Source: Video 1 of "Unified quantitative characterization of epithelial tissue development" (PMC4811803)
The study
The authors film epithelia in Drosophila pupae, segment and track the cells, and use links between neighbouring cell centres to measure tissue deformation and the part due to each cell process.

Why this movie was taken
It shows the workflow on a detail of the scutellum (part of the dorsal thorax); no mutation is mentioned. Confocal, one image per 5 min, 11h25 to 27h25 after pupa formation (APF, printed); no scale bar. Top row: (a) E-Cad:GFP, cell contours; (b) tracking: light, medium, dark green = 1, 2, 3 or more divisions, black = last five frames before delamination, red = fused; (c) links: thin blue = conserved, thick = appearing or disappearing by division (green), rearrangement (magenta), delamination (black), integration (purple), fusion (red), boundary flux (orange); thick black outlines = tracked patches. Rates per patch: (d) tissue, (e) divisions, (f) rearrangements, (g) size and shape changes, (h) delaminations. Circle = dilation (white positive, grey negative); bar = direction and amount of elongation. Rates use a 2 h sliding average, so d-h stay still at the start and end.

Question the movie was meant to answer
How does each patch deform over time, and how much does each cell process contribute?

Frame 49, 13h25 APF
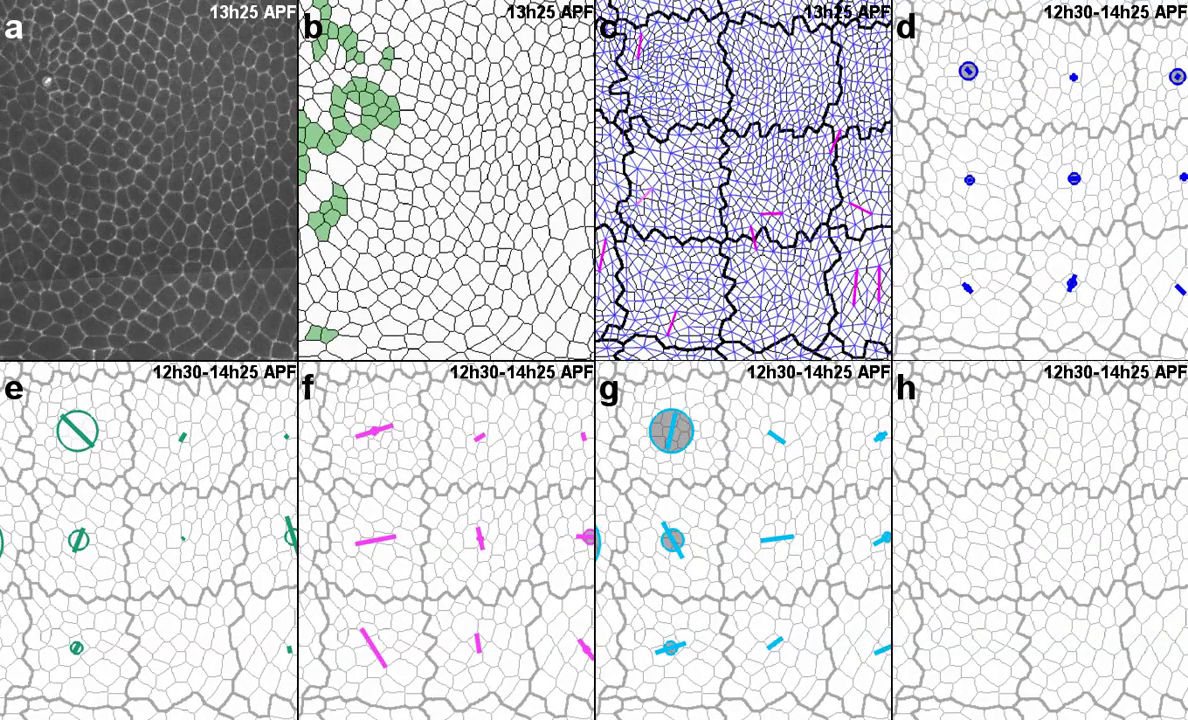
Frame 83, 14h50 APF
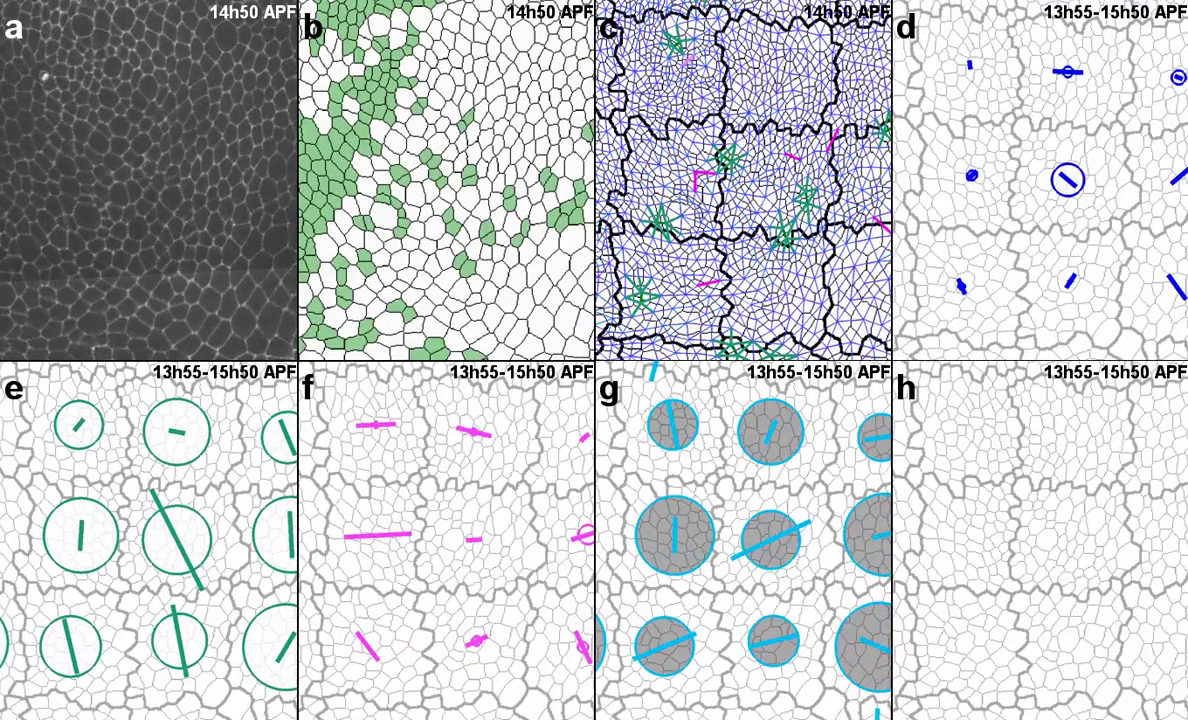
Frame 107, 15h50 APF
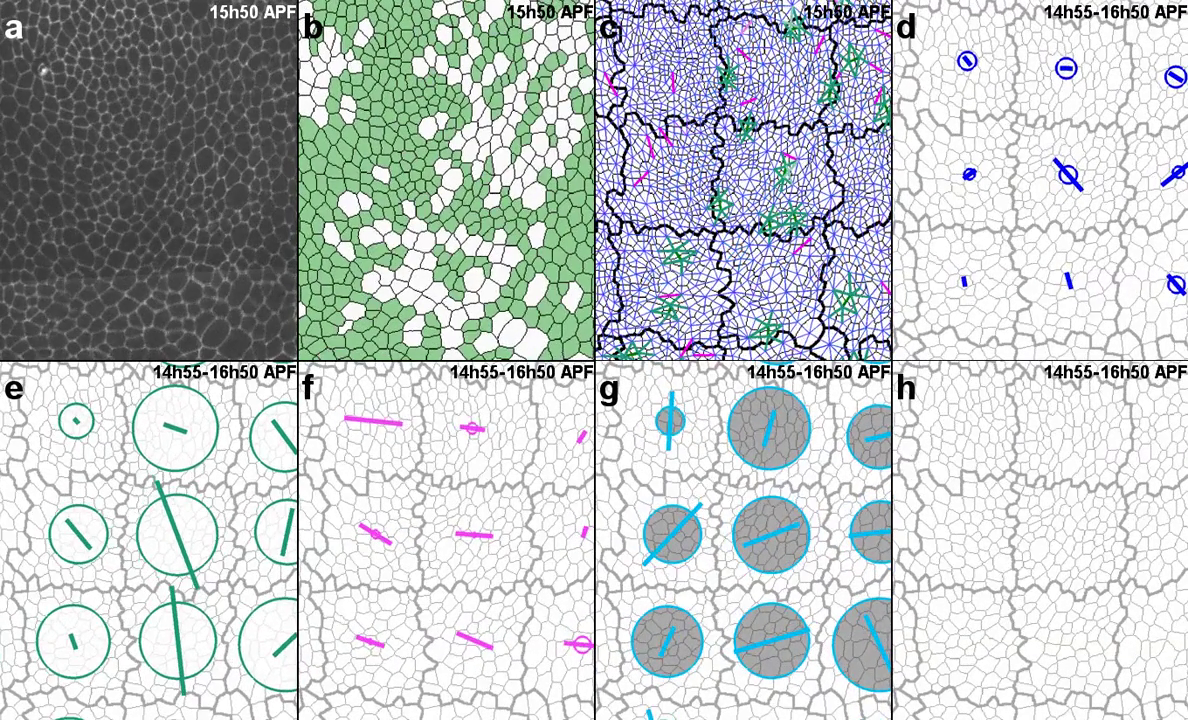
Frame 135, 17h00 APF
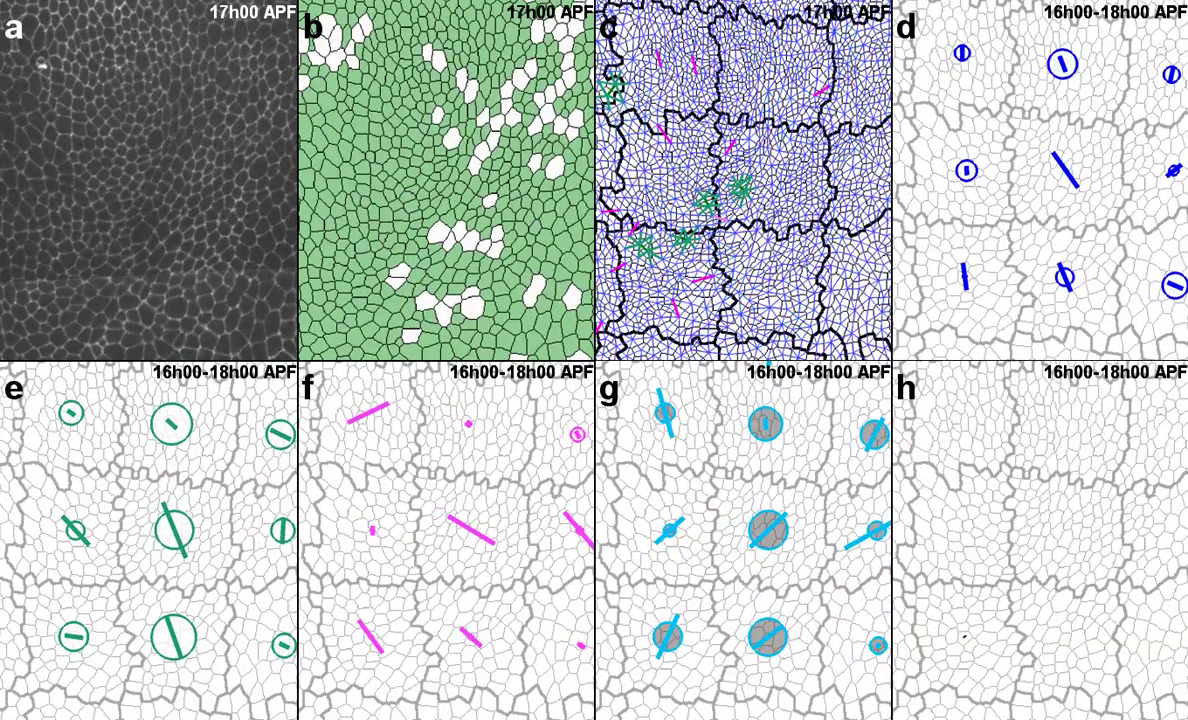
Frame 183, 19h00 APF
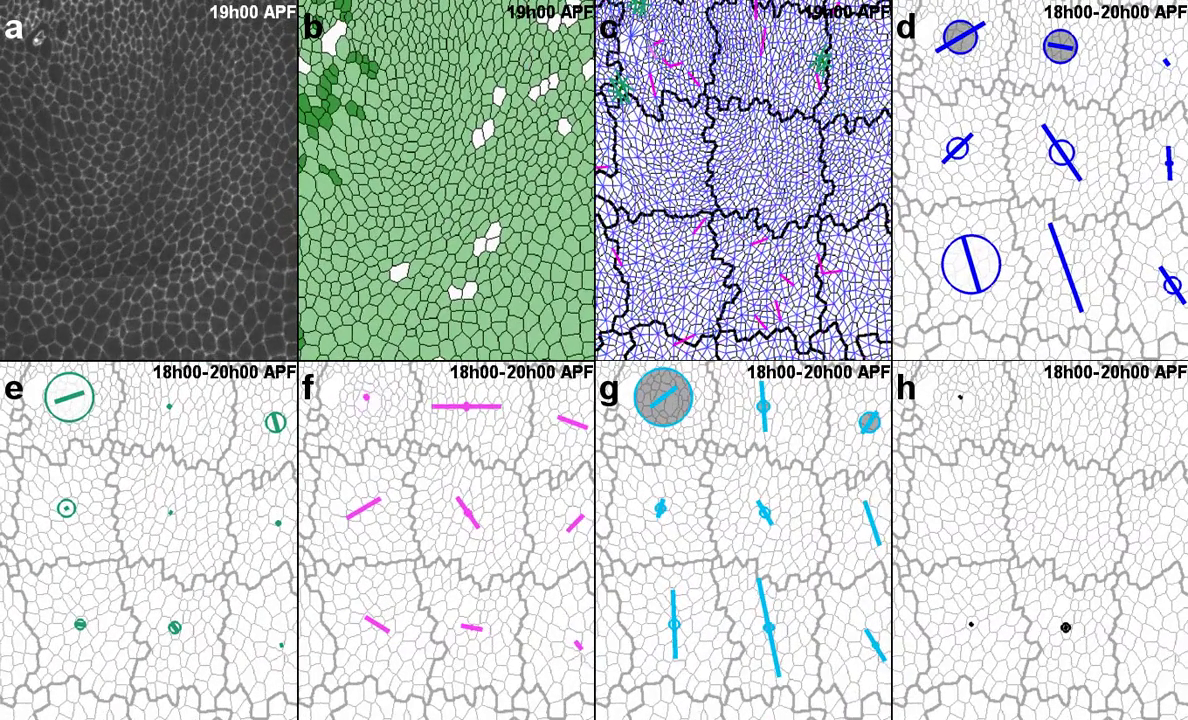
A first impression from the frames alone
Division rounds may repeat the same map at roughly six-hour intervals, as if early phase is inherited. Seen: places that divide early in one round tend to lead the next. The upper corner starts at about 11h30, re-enters from about 17h20 and starts a third round at about 23h45. A separate lower pair on the same side is marked by 13h25. Second-round pairs appear near there at about 20h-21h, and the lower third-round pocket appears there at about 25h15. A group at the opposite edge divides by about 14h35, and second-round cells cluster near the same edge by about 21h25. The late-dividing upper area opposite the first clusters also keeps many once-divided cells. Inference: a similar intermitotic timer running from staggered G2 exits could explain the isolated third-round pocket without a new local cue in each round. The notes favoured local cues. Positions drift, so lineage identity is not proven from the sheets.

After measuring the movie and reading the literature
Early-dividing fly cells stay ahead in later rounds
In one developing fly back, cells that made their first pupal division at least an hour before or after their close neighbours nearly always had daughters that kept that lead or lag at the next division, so the map of early and late places largely repeats.

Limits first: this is one animal, no perturbation or cell-cycle marker is available, and the movie re-uses the authors' tracking. The repeat is seen; its cause is inferred.

The first reader asked whether places that divide early in the pupal scutellum lead again, and whether an internal timer could explain it. Panel b is sharp enough to segment, and its generation colours check each division, so lineages could be tested.

The repeat from round one to round two is real at cell level. Of 79 mothers that divided over an hour away from their neighbours' average, 77 had daughters on the same side of their neighbours in round two; for all mothers it is 233 of 271. The local slope is 1.31, while exchanging times between near neighbours gives 0.04. Small differences are less well kept (66% at 0.1-0.5 h), and the upper-right block has a shallow slope.

Several parts of the first account fail or narrow. The interval is a median 7.8 h, not six, and lengthens in later lineages. The lower third-round pocket entered from outside the field and does not descend from the lower early pair, meeting that refutation for the pocket. At the opposite edge early mothers do lead, but 7 of the 12 earliest second dividers there had ordinary first-division times. In round three, 23 of 24 traced divisions, from 9 mothers, came from about the earliest 7%, yet 0 of 7 early cells outside the upper-left region divided a third time. Being early is not enough; place matters.

The best reading is a fairly regular time from one mitosis to the next, modulated by region or stage. Near non-sisters born together are almost as synchronous as sisters, so birth time matters more than kinship. Apical size contributes but does not remove the effect. In early dividers the local slope is near one, as a plain timer predicts; the larger overall slope may reflect general slowing. G2 exit as the origin is untested.

Video 3 contains the same field. Its opposite half repeats the map in rounds two and three, the anterior notum less strongly; final division number follows first-division time only weakly.

The paper displays the movies, final counts and two waves, but the text and figures I opened contain no successive-division timing. The nearest work explains first-division order in this tissue; timing memory is known in cultured lineages. This is a new case of a known kind.

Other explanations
1. Fresh local cues each round. Against as main cause of round 2: neighbours should lose order (slope near 0), observed 1.31. For as a modifier: cycle length varies by block, third divisions limited to one region among early cells (19 of 37 vs 0 of 7), and early second dividers on the right with ordinary t1. A cell-by-cell cue that persists in the lineage is not excluded. About 15% as main cause for round 2; about 40% for where round 3 occurs.
2. Apical size sets both rounds. For: larger mothers divide earlier (local r=-0.55), larger sister earlier (r=-0.28, 202 pairs). Against: t1 coefficient stays 1.23 +/- 0.05 with both areas included. Volume unmeasured. About 10%.
3. Lineage speed versus developmental slowing as the source of slope above 1: not separable. Third cycles (median 7.0 h) exceed second cycles (5.8 h) in the 24 third-round lineages, hinting at slowing, but selection biases both.
4. Tracking artefact. One implausible 0.17 h third cycle and 3 of 476 second cycles under 3 h were found and removed. The swap null and visual audit argue against it for the main result. Under 3%. The authors' own tracking is inherited.
5. Censoring at the movie end lowers slopes by removing late t2; it does not create them, but it weakens all third-round numbers.

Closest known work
Nearest, opened: PMC4958321. Same tissue: neighbours of bristle precursors divide first through Notch and Cdc25/Wee1/Myt1. Passages read give no carry-over to the next division; it offers a possible origin for the first stagger. What is left as new: the order persists from one division to the next in 271 mothers of one animal, with position controlled.
PMC7018508 (opened): inherited size and cycle speed correlate cycle lengths in cultured cell lineages, with censoring warnings. Same kind of timing memory; culture, and cycle length rather than spatial order across rounds.
PMC8933001 (abstract only): a mitotic wave among notum bristle precursors; one wave, other cells.
PMC2672598 (abstract opening only): histoblast cell cycle; other tissue.
PMC4811803 (source, passages and figures): two waves, no lineage timing.
Search was limited to titles and abstracts in open papers, so absence is weak evidence.

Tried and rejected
A fixed six-hour interval (median 7.8 h). Descent of the lower third-round pocket from the lower early pair (it entered over the edge). Early t1 as sufficient for a third division (0 of 7 outside the upper-left region). Birth area as the explanation. Video 3 colour-patch tracking: 80 of 130 patches usable; T1-T2 Spearman 0.72 in the 52 that reached threshold, but T1 against final twice-divided fraction weak (-0.38 overall; not significant in any half-by-region subset; local residual p=0.057), so order predicts timing better than division number. Cell tracking in Video 3 was not attempted (cells a few pixels wide).

